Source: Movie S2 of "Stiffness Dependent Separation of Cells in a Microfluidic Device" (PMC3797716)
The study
The authors flow cells through a microchannel whose top wall carries periodic rigid diagonal ridges. The gap under the ridges is smaller than a cell, so passing cells are compressed repeatedly. They ask whether cell stiffness affects the path taken.

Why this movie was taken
It shows human K562 lymphoblastic cells treated with cytochalasin D, an actin-depolymerizing drug used to soften them (2 µM in the text; the dose is missing from the caption). Untreated cells are filmed separately. Single grey-scale high-speed view on an inverted microscope; no fluorescent marker is mentioned for this movie. Diagonal lines belong to the ridged channel; which lines bound a ridge is not stated. The ruler is in pixels, with no µm scale; treated cells average about 15 µm across. Ruler, cyan borders and right-hand panel are camera software. The panel gives a 345 µs recording interval and a clock running from 23.099 to 56.884 ms; the file has only 39 frames, so recorded images may be skipped. Flow direction is not stated.

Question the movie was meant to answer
What path do drug-treated cells take across the ridges, along and across the channel?

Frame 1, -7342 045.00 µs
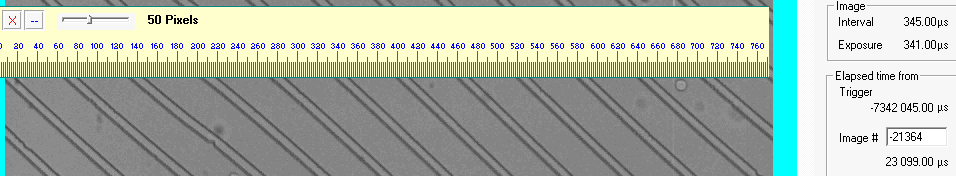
The cells under test are K562 leukaemia cells, which grow in suspension and round up under a tensed actomyosin cortex. That cortex provides much of a cell's resistance to squeezing; the nucleus, the remaining cytoskeleton and the viscous cytoplasm provide the rest. Cytochalasin D caps the growing ends of actin filaments, so the cortex thins and the cell should soften, though the movie does not measure stiffness.

Flow pushes each cell into a gap narrower than itself. A stiff cell should press back harder against a diagonal ridge, and that force could deflect it along the ridge. A softer cell should yield more and may follow the fluid instead, which the ridges themselves steer sideways; soft and stiff cells are separated this way in a similar ridged channel (PMC5435733). The test is therefore how far treated cells drift across the channel as they travel along it. Over the roughly 34 ms filmed, their response should be largely passive deformation, too fast for much cytoskeletal remodelling.

At the start, one small round body with a sharp rim, just below the ruler, is the best candidate for a treated cell. It lies in a wide space between two pairs of diagonal lines. Its circular outline shows no obvious flattening, but compression is vertical and hard to see from this view. A second rim of similar curvature just enters the view along the border opposite the ruler, and may be another cell. The fainter specks may be debris or out-of-focus material. Motion, and so flow direction, cannot yet be judged.

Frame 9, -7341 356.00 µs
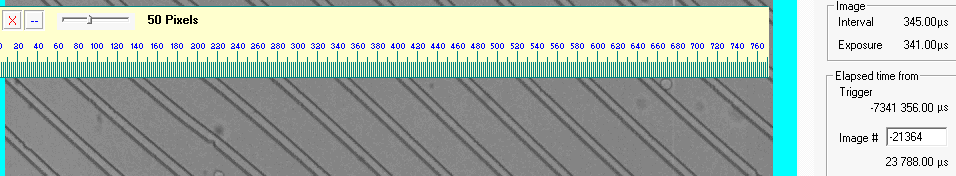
The flow is now visibly carrying the candidate cell along the channel. Its round body has moved leftward by slightly more than its own diameter in 0.69 ms, while the darker specks stay put. The partly hidden body at the opposite border moves leftward by about the same amount, so it too is probably a suspended cell, whereas the specks are stuck or out-of-focus material. If the candidate is near the 15 µm average, its speed is roughly 25 mm/s. K562 cells cannot propel themselves at anything like this speed, so fluid drag must be driving it.

Nearly all the displacement is along the channel. Any sideways shift is too small to judge, so this step shows neither deflection by a ridge nor its absence. The cell has come up to a first pair of diagonal lines, with its leading rim close to the upstream line, and its centre is already less bright than in the wide space. The outline remains roughly round where the ruler does not hide it. Early contact with a ridge or a shift in height or focus could dim the centre, so its softness is not yet tested here.

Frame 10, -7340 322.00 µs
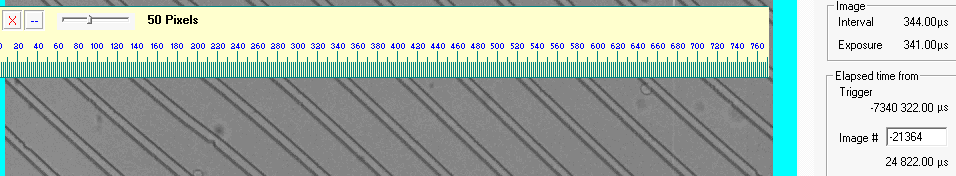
The candidate cell has just crossed its first pair of diagonal lines, swept through by fluid drag, and it shifts sideways as it does so. Over 1.03 ms it moves leftward by about one and a half of its own diameters, roughly 23 mm/s if it is near average size, against about 26 mm/s on approach. There is no arrest of the kind strong resistance in a gap might cause. In the companion movie, an untreated cell repeatedly stalls against the upstream line of such pairs, so each pair probably marks a ridge with its narrow gap.

The cell also shifts away from the ruler by about 0.4 of a diameter. A cell guided along these diagonals while moving left would drift toward the ruler, so this is crossing rather than sliding along them. Fluid turning to cross the ridge more squarely, or an elastic push on leaving the gap, could both produce it.

The outline, now clear of the ruler, stays nearly round, with its trailing side still over the downstream line and its centre dim. Compression in depth cannot be excluded, so drug-induced softening remains unshown.

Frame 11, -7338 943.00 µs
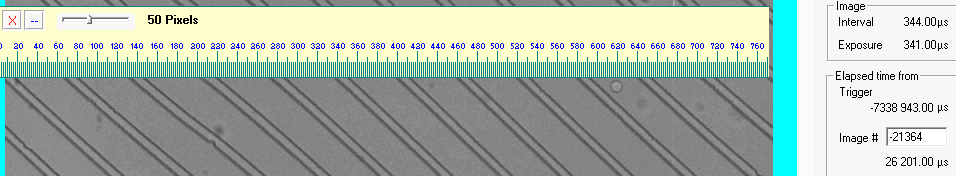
Fluid drag carries the candidate cell leftward by about two and a half of its own diameters in 1.38 ms, across the wide space after the first pair. That is roughly 26 mm/s if it is near average size, slightly faster than over the pair, so any resistance there was brief.

The cell's sideways position shifts back toward the ruler by about a fifth of its diameter, undoing roughly half of its outward turn at the pair. This shift is in the direction expected for guidance along the diagonals, but far too small for a cell sliding along one. Fluid that crosses a ridge and then partly follows the groove beside it would carry a cell this way, out and then back.

The cell's bright centre and even rim have returned. That fits quick, passive recovery from a squeeze by a compliant cell, but refocusing, or the loss of the overlapping line, could look the same, and a cell that met little compression would move similarly. The fainter, blurred bodies upstream have not moved, so they are not free-flowing cells.

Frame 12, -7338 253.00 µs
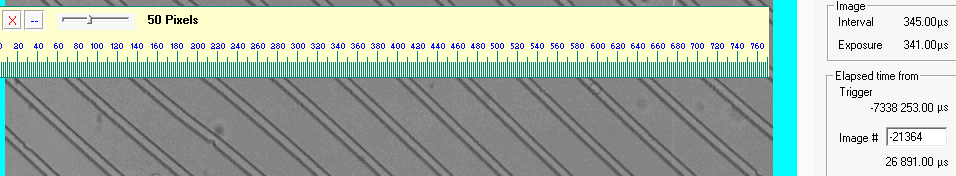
Fluid drag has carried the candidate cell onto its second pair of diagonal lines, and its centre now lies between them, probably in the narrow gap under a ridge. It moves leftward by about one and three-quarter diameters. The clock allows only 0.69 ms for this, which would mean a sudden speed-up to 35-40 mm/s, but a reading late by a single recorded image would restore the earlier 25 mm/s. No acceleration into the gap can therefore be claimed.

The cell shifts about a fifth of a diameter away from the ruler, whereas sliding along the diagonal would have taken it more than a diameter toward it. It therefore enters the pair without visible arrest, as expected if a weakened cortex offers little resistance. Its bright centre has faded, as at the first pair, and the lines break its rim, but its outline has not widened. Any squeezing is therefore slight or hidden in depth.

The clearest blurred body upstream has stayed put, as before, so it is not a free-flowing cell.

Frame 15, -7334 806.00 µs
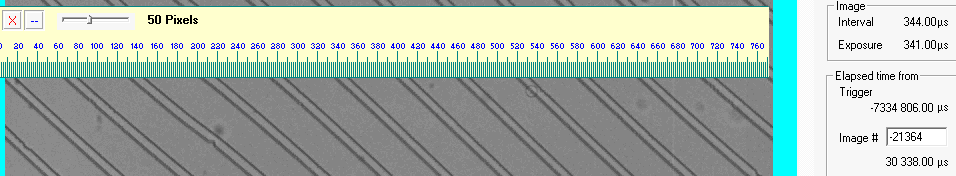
The flow has carried the candidate cell off the second pair of diagonal lines, across the wide space beyond and onto the third pair, so it is clearly crossing the diagonals rather than following them. It travels about five diameters leftward in 3.45 ms (roughly 22-23 mm/s if near average size), with small sideways wobbles and a net shift of about a fifth of a diameter away from the ruler. Guidance along a diagonal would have carried it over four diameters the other way.

The apparent burst of speed into the second pair is followed by an equally odd slow step out of it, and the two average to about 24 mm/s. Neither is likely to be real. The cell then runs at about 27 mm/s through the wide space and 23 mm/s onto the third pair. It moves toward the ruler in the wide space and away from it again at the pair, as at the first pair. Neither pair stops it, which fits a drug-weakened cortex yielding under load.

The cell looks evenly round with a bright centre in the wide space. Any squeezing must therefore have largely relaxed within about 1.4 ms, or been slight. Its centre dims again at the third pair, perhaps from compression, though a change in height or focus could do the same. The second cell, at the opposite border, keeps pace leftward and slips in and out of view, so it too appears to wobble sideways.

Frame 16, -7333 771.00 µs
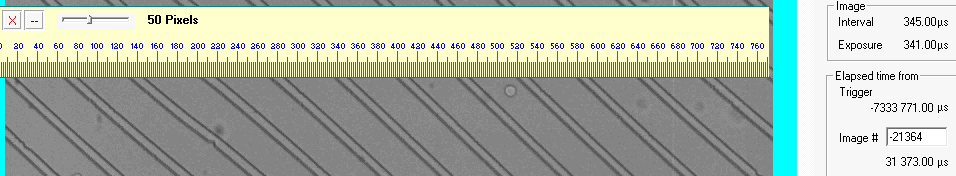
The treated cell has now cleared the third pair of diagonal lines and entered the next wide space, so it has crossed three pairs in succession without being captured by any. Fluid drag moves it about one and three-quarter diameters leftward in 1.03 ms, again roughly 25 mm/s if near average size. It leaves the pair without any hold-up, so resistance in the gap must be small.

The cell's sideways shift is within measurement error, whereas sliding along the diagonal would have carried it under the ruler. This fits a weakened cortex that yields instead of pressing back hard enough to deflect the cell.

Its centre, dim over the lines, is bright again inside an even rim. Rapid recovery from squeezing, within about 1 ms, could produce this, and would be passive relaxation rather than actin rebuilding. A change in height, or simply the loss of the overlapping lines, could look the same.

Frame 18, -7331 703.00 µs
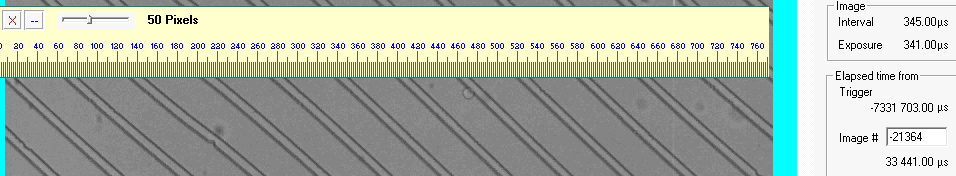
The treated cell has now passed a fourth pair of diagonal lines, again without being captured. Fluid drag carries it about three and a half diameters leftward in 2.07 ms, from the wide space to the pair's downstream line. If it is near average size, it runs at roughly 27 mm/s on approach and 22-23 mm/s over the lines. The same small loss of speed appeared at the first and third pairs, so modest resistance in the gap is plausible.

The cell edges toward the ruler on approach, by about a fifth of a diameter, then away from it over the pair by about 0.4. The net shift is about a fifth of a diameter away, whereas guidance would have taken it roughly three diameters toward the ruler.

Its bright centre fades as it meets the pair, as at the earlier pairs. This recurrence suggests a change tied to the ridges, probably compression or a shift in height. With the outline still round and no widening, softening itself remains an inference.

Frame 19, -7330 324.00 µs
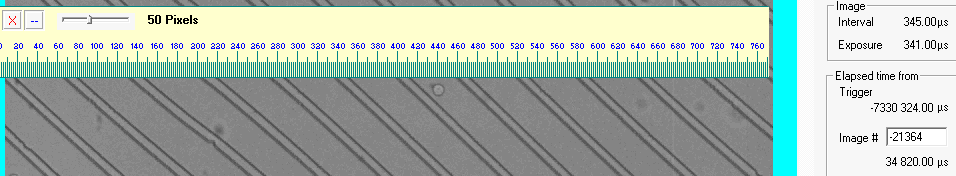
The treated cell has left the fourth pair of diagonal lines and re-entered a wide space, so four successive pairs have now failed to capture it. Fluid drag carries it about two and a half diameters leftward in 1.38 ms, roughly 26 mm/s if it is near average size. The slight slowing over the fourth pair has therefore not persisted, and any resistance there was small or brief.

The cell also moves about a quarter of a diameter back toward the ruler, against roughly two diameters expected for sliding along a diagonal. This return does not quite cancel its outward turns. At the same point of the ridge cycle it now lies about a quarter of a diameter further from the ruler than it did three pairs earlier, so a slight drift opposite to guidance is building up. A small tilt of the channel in the view could also give that.

Its bright centre and even rim have returned, repeating the change seen after earlier pairs. That recurrence fits rapid, passive recovery after each gap, probably driven by the remaining cortex and membrane tension. Refocusing as the cell changes height could look the same, and without an untreated cell the movie cannot assign this path to actin loss. The second cell, along the opposite border, is now leaving the view, also without visible arrest.

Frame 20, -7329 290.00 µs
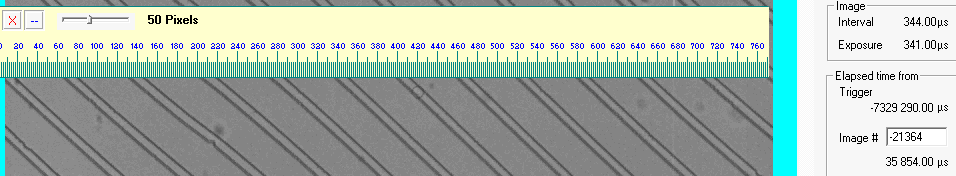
The treated cell is now inside a fifth pair of diagonal lines, still moving mainly along the channel. Fluid drag carries it about one and two-thirds diameters leftward in 1.03 ms, roughly 24 mm/s if it is near average size, so entering the pair brings no clear slowing. It shifts about a fifth of a diameter away from the ruler, whereas guidance along the diagonal would have carried it more than a diameter toward the ruler, and partly under it.

The cell's bright centre has faded again, as at every earlier pair, and the lines interrupt its outline. This strengthens the link to the ridges: the cell is probably being pressed, or shifted in height, each time it reaches a pair. The lack of a sideways kick toward the ruler fits a weakened cortex that yields with little elastic push-back. Slight compression would give the same path, and the cell has not yet cleared this pair.

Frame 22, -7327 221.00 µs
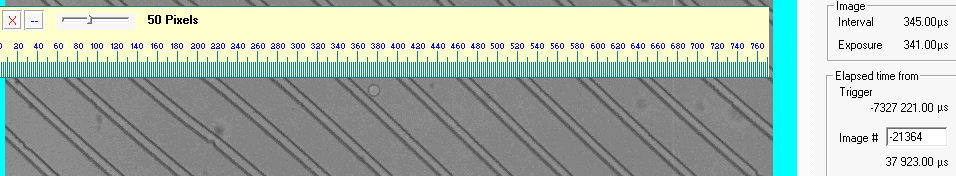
The treated cell has crossed the fifth pair of diagonal lines and almost reached the sixth, again without being captured. Fluid drag carries it about three and a half diameters leftward in 2.07 ms: roughly 24 mm/s leaving the pair and 27 mm/s through the wide space, if it is near average size. A small loss of speed at the pairs has now recurred and may be real.

The cell shifts slightly away from the ruler as it leaves the pair, then about a quarter of a diameter back toward it in the wide space. This repeats its path around the earlier pairs. If the pairs mark the narrow gaps, fluid turning to cross a ridge and then partly following the wider groove would produce this wobble; brief elastic pushes could too. It mostly cancels, leaving less than a tenth of a diameter of outward drift per pair, whereas guidance would have carried the cell about three diameters toward the ruler over this interval.

Its bright centre returned within about 1 ms, matching the earlier recoveries.

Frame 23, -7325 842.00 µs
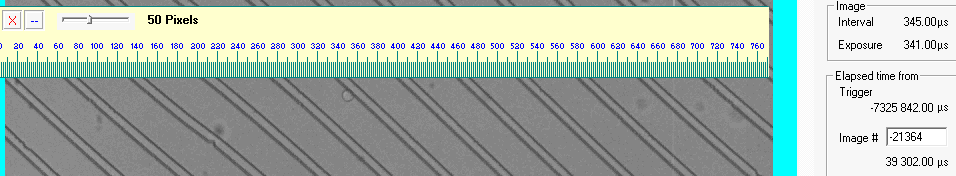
The treated cell has crossed the sixth pair of diagonal lines, turning further away from the ruler as it did so, and only its trailing side still overlaps the downstream line. Fluid drag carries it about two diameters leftward in 1.38 ms, roughly 23 mm/s if it is near average size, against 27 mm/s in the preceding wide space. Slight slowing at a pair has now recurred, making some resistance there more plausible.

The cell shifts nearly half a diameter away from the ruler, where guidance would have carried it over one and a half diameters toward it. If the pairs are the narrow gaps, a stiff cell pressing on entry should be pushed back upstream and toward the ruler. The opposite shift better fits a compliant cell following fluid that turns to cross the ridge more squarely, though a push on leaving the gap could contribute. The cell's centre is dim again, but its outline stays round without widening, so squeezing is not shown directly.

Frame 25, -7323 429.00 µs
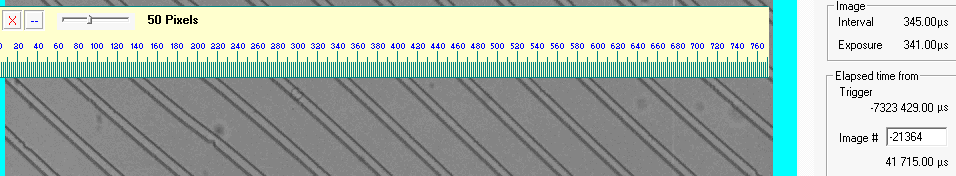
The treated cell has cleared the sixth pair of diagonal lines and is now between the lines of a seventh, still uncaptured. Fluid drag carries it just over four diameters leftward in 2.41 ms, at roughly 25-27 mm/s through the wide space and up to the seventh pair if it is near average size. Arrival brings no clear slowing, so any resistance at the pairs remains small or brief.

In the wide space the cell recovers about a fifth of a diameter toward the ruler, then holds its sideways position within error as it meets the pair. Guidance would have taken it about three and a half diameters that way. The outward turn at the sixth pair was therefore largely undone, though a slight outward drift per pair remains.

The cell was evenly round with a bright centre in the wide space; at the pair its centre is dim and the lines break its outline again. That fits another passive squeeze after rapid recovery, probably eased by a weakened cortex, but line overlap or a height change could look similar.

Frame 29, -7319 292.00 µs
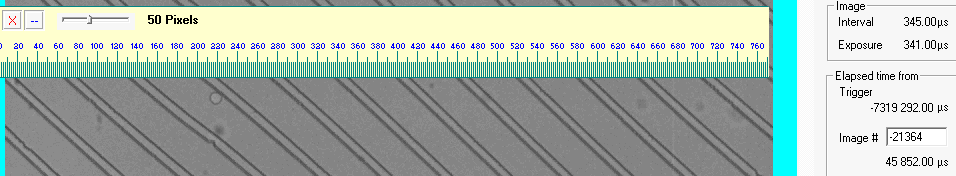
The treated cell has left the seventh pair of diagonal lines, crossed the wide space and passed over an eighth, still uncaptured. Fluid drag carries it about six and a half diameters leftward in 4.14 ms: about 22 mm/s leaving the seventh pair, 27 mm/s through the wide space and 21-24 mm/s at the eighth, if it is near average size. This recurring loss of speed makes modest drag or contact in the gaps more likely.

The cell turns about a quarter of a diameter away from the ruler leaving the seventh pair, returns in the wide space, then turns away again over the eighth. That rhythm fits a compliant cell following fluid that turns across each ridge, although elastic release on exit could contribute. Its bright centre fades at the pair and is largely back just beyond the downstream line, consistent with quick passive recovery.

Summed over the movie, the wobbles leave a small drift away from the ruler, opposite to guidance along the diagonals. It is slight enough that a tilt of about one degree between channel and view could produce it.

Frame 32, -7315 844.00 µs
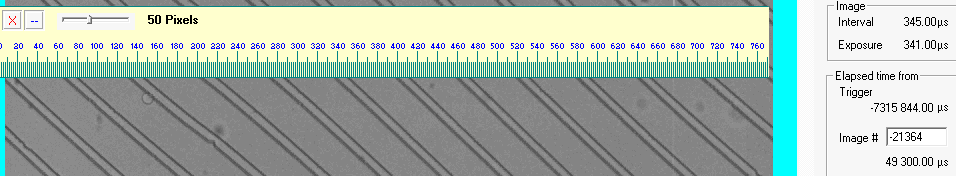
The treated cell has now completed nearly a full ridge cycle, from just beyond the eighth pair to just beyond the ninth, with almost no net sideways shift. Fluid drag carries it about five and a half diameters leftward in 3.45 ms; guidance along the diagonal would have taken it over four diameters toward the ruler. The small outward drift noted last time therefore did not grow over this cycle.

Within the cycle, the cell moves about a third of a diameter toward the ruler through the wide space and up to the pair, then about 0.4 of a diameter away across it. If it is near average size, its speed falls from 25-26 to about 20 mm/s over the lines, which supports modest drag or contact there. Its bright centre, clear in the wide space, fades again at the pair.

The cell's rim stays intact and round, with no visible rupture or lasting distortion after repeated crossings. That fits passive squeezing and recovery with a weakened cortex, but slight compression remains possible.

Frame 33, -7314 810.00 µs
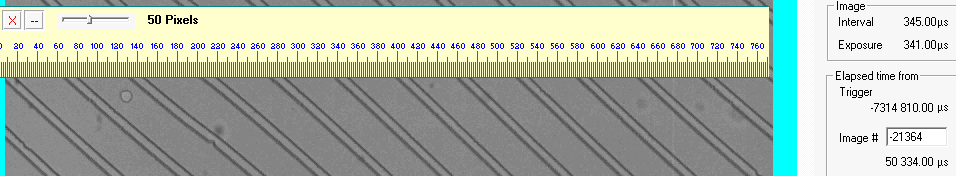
The treated cell has cleared the ninth pair of diagonal lines and is back in a wide space, having regained speed. Fluid drag carries it about one and three-quarter diameters leftward in 1.03 ms, roughly 25 mm/s if it is near average size, against about 20 mm/s over the lines just before. The slowing is therefore local to the pair, as expected if drag or wall contact rises in a gap and falls once the cell leaves.

The cell edges toward the ruler by perhaps a sixth of a diameter, close to measurement error; guidance along the diagonal would have carried it well over one diameter that way. Leaving the pair has not produced a large sideways push.

Its rim is again even around a bright centre, repeating the earlier recoveries. Passive rounding by membrane tension and the remaining cortex probably contributes, though refocusing and loss of the overlapping line could look the same.

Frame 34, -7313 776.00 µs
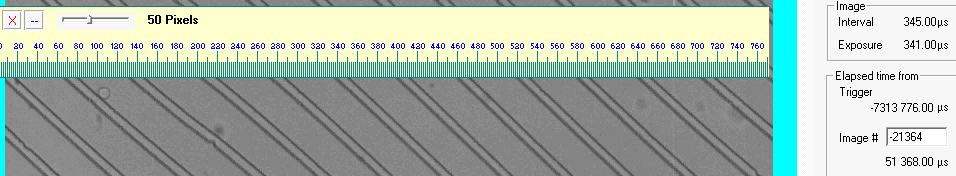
The treated cell is completing its run through the wide space and has come up to the next pair of diagonal lines, the tenth, with no sign of arrest. Fluid drag carries it about one and three-quarter diameters leftward in 1.03 ms. That is again roughly 25 mm/s if it is near average size, so the speed regained after the ninth pair is held up to the approach.

The cell drifts about a quarter of a diameter toward the ruler, where sliding along the diagonal would have moved it nearly one and a half. Earlier wide spaces showed the same inward drift. It therefore probably reflects fluid partly following the groove between ridges, with the cell carried along; early contact with the ridge edge could add to it.

The cell's rim is still round, but its bright centre is beginning to dim before its centre reaches the upstream line. This could be the start of another squeeze, though a height change or overlap with the nearby line would look similar. Crossing has yet to be shown here.

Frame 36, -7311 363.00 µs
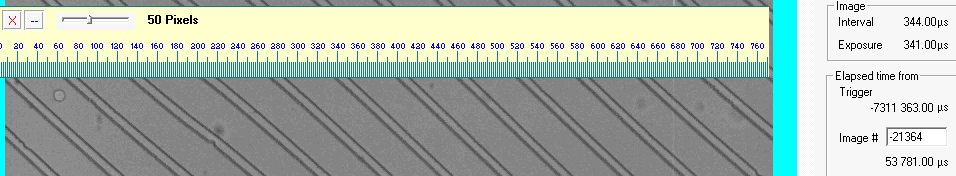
The treated cell has crossed the tenth pair of diagonal lines and re-entered a wide space, so its approach did not end in capture. Fluid drag carries it about three and two-thirds diameters leftward in 2.41 ms. If it is near average size, it runs at roughly 21 mm/s across the pair and 25 mm/s after leaving it, again placing a modest, quickly reversed slowing at the lines.

The cell turns about 0.4 of a diameter away from the ruler over the pair, then recovers roughly a quarter in the wide space. Guidance would have carried it about three diameters toward the ruler. Repeated at so many pairs, this rhythm points to the ridge geometry, probably a compliant cell following fluid steered by ridge and groove; elastic release on exit could add to the outward turn.

The cell's centre is dim at the downstream line and bright inside an even rim about 1 ms later, so any squeeze left no lasting distortion. Little compression would look similar.

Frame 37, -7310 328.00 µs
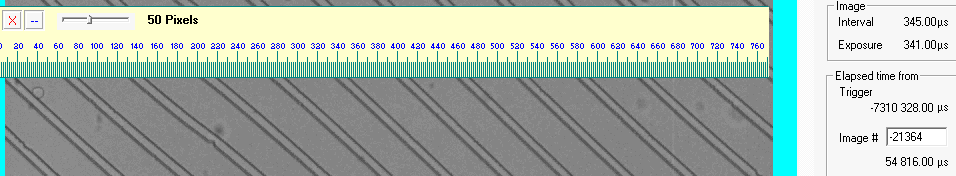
The treated cell has crossed the wide space and reached the eleventh pair of diagonal lines, still riding the flow without arrest. Fluid drag carries it about one and three-quarter diameters leftward in 1.03 ms, again roughly 25 mm/s if it is near average size. Since its approach to the tenth pair it has covered one full ridge cycle in 3.45 ms, the same time as an earlier cycle. Repeated crossings have therefore not progressively slowed it, nor shown any sign of stiffening or sticking.

The cell drifts about a quarter of a diameter toward the ruler, against nearly one and a half for sliding along the diagonal. With the previous step, this cancels its outward turn at the tenth pair, and again fits a compliant cell partly steered by fluid in the groove, though early ridge contact could contribute.

The cell's centre has dimmed and its rim is interrupted where the line overlaps it. A new squeeze may be starting, but the overlap prevents a firm reading, and crossing of this pair is not yet shown.

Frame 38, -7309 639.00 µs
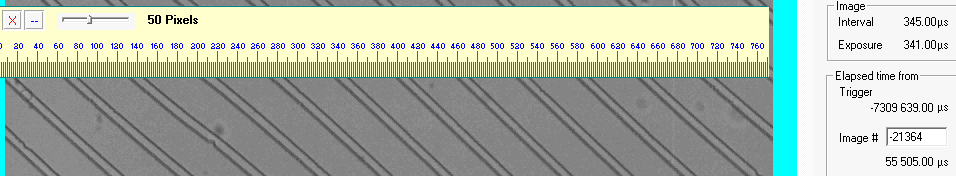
The treated cell is now passing through the eleventh pair of diagonal lines, turning away from the ruler as it does so, and has not been captured. Fluid drag carries it about one diameter leftward in 0.69 ms, roughly 20-23 mm/s if it is near average size. That is a little below the 25 mm/s approach, as at earlier pairs, but the difference is close to measurement error over so short a step.

The cell shifts about a quarter of a diameter away from the ruler, whereas sliding along the diagonal would have moved it nearly one diameter toward it. This repeats the outward turn at earlier pairs and roughly cancels the inward drift of the preceding wide space. It again fits a compliant cell carried by fluid turning across the ridge, though elastic release toward the exit could contribute.

The cell's outline is still compact and roughly round, but the lines overlap its rim, so squeezing cannot be read. It is close to leaving the view, and recovery beyond this pair has yet to be shown.

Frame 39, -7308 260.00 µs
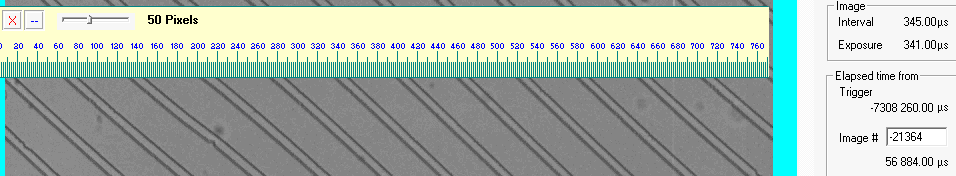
The treated cell has crossed the eleventh pair of diagonal lines and is leaving the view, with only its curved trailing rim still showing in the next wide space. Fluid drag has carried it about two diameters leftward in 1.38 ms, roughly 22 mm/s if it is near average size, so the pair did not arrest it. Its sideways shift is within error, where sliding along the diagonal would have taken it nearly two diameters toward the ruler. Too little of it remains visible to judge recovery.

Over about 34 ms this one cell travelled some 55 diameters along the channel and drifted only about one diameter away from the ruler, crossing every pair it met. That is the path expected if actin loss lets the cortex yield, leaving too little elastic push-back to overcome the fluid. Fast flow could give a similar path: in a related device, a high flow rate sent both soft and stiff cells toward the soft-cell outlet (PMC5435733). The movie does not measure stiffness, and only untreated cells at the same flow can show whether softening caused it.

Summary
Untreated K562 cells resist squeezing through an actin cortex, the nucleus and viscous cytoplasm. Cytochalasin D caps growing actin filaments, so the cortex should weaken. Flow then drives the cell through gaps narrower than itself, where elastic push-back from a stiff cell could deflect it along a ridge, while a soft cell should yield and follow the fluid.

One treated cell could be followed throughout, from 23.1 to 56.9 ms. Fluid drag carried it about 55 diameters leftward at roughly 24 mm/s, if it is near average size. It crossed eleven pairs of diagonal lines, probably the ridges, without arrest. It drifted toward the ruler in the wide spaces and away from it over the pairs, where it also slowed modestly. Its bright centre faded at the pairs and returned within about 1 ms, as in the wide space at 50.3 ms, but its outline never visibly widened. That fits slight or brief passive squeezing and recovery, though neither compression nor softness was measured. A second, partly hidden cell ran leftward at similar speed along the opposite border until about 35 ms.

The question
The movie answers this partly: the path is clear, but for one cell. It ran almost straight along the channel, cutting across the diagonals, and drifted only about one diameter away from the ruler, roughly 1 µm per ridge. Following the diagonals would have taken it about 50 diameters the other way. The frames at 23.1, 30.3, 37.9 and 50.3 ms show the path; at 56.9 ms only its trailing rim remains. The net drift lies toward crossing the ridges more squarely, but a tilt of about one degree between channel and view could produce it.

In the companion movie, one untreated cell repeatedly stalls at the upstream line of a pair, for up to about 100 ms. It takes about 1 s to cross a similar view and drifts a little over one diameter toward guidance along the ridges. In another study, untreated K562 cells also slowed on ridges and drifted up, while cytochalasin-treated cells kept a nearly constant speed and drifted slightly the other way (PMC5802930). The contrast fits softening, but the two movies may differ in flow, and in a related device a high flow rate sent soft and stiff cells the same way (PMC5435733). Without matched flow, replicates and stiffness measurements, the path cannot be attributed to actin loss.

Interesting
1. The treated cell zigzags with the ridge cycle, by about 0.4 of a diameter. Fluid probably steers it along grooves and across ridges, though elastic pushes at entry and exit could contribute. I am sure of the rhythm, not its cause. Small tracer beads and cells of matched size but different stiffness would separate fluid steering from elasticity.

2. The cell slows by roughly a sixth at the pairs, from about 26 to 22 mm/s on average, then regains speed. This could be friction, wall drag or viscous resistance from the nucleus and cytoplasm. Each dip is near measurement error, but it recurs at pair after pair, so I am fairly confident of the slowing and unsure of its cause. Faster imaging, varied gap heights and non-adhesive coatings would test it.

3. The cell's appearance recovers within about 1 ms, with no cumulative distortion or slowing over eleven pairs. Residual cortex, membrane tension or nuclear elasticity may restore its shape without actin rebuilding. Confidence is low, because focus and line overlap also alter its appearance and no widening was seen. Side-view imaging with membrane and nuclear dyes, with and without drug, would test it.

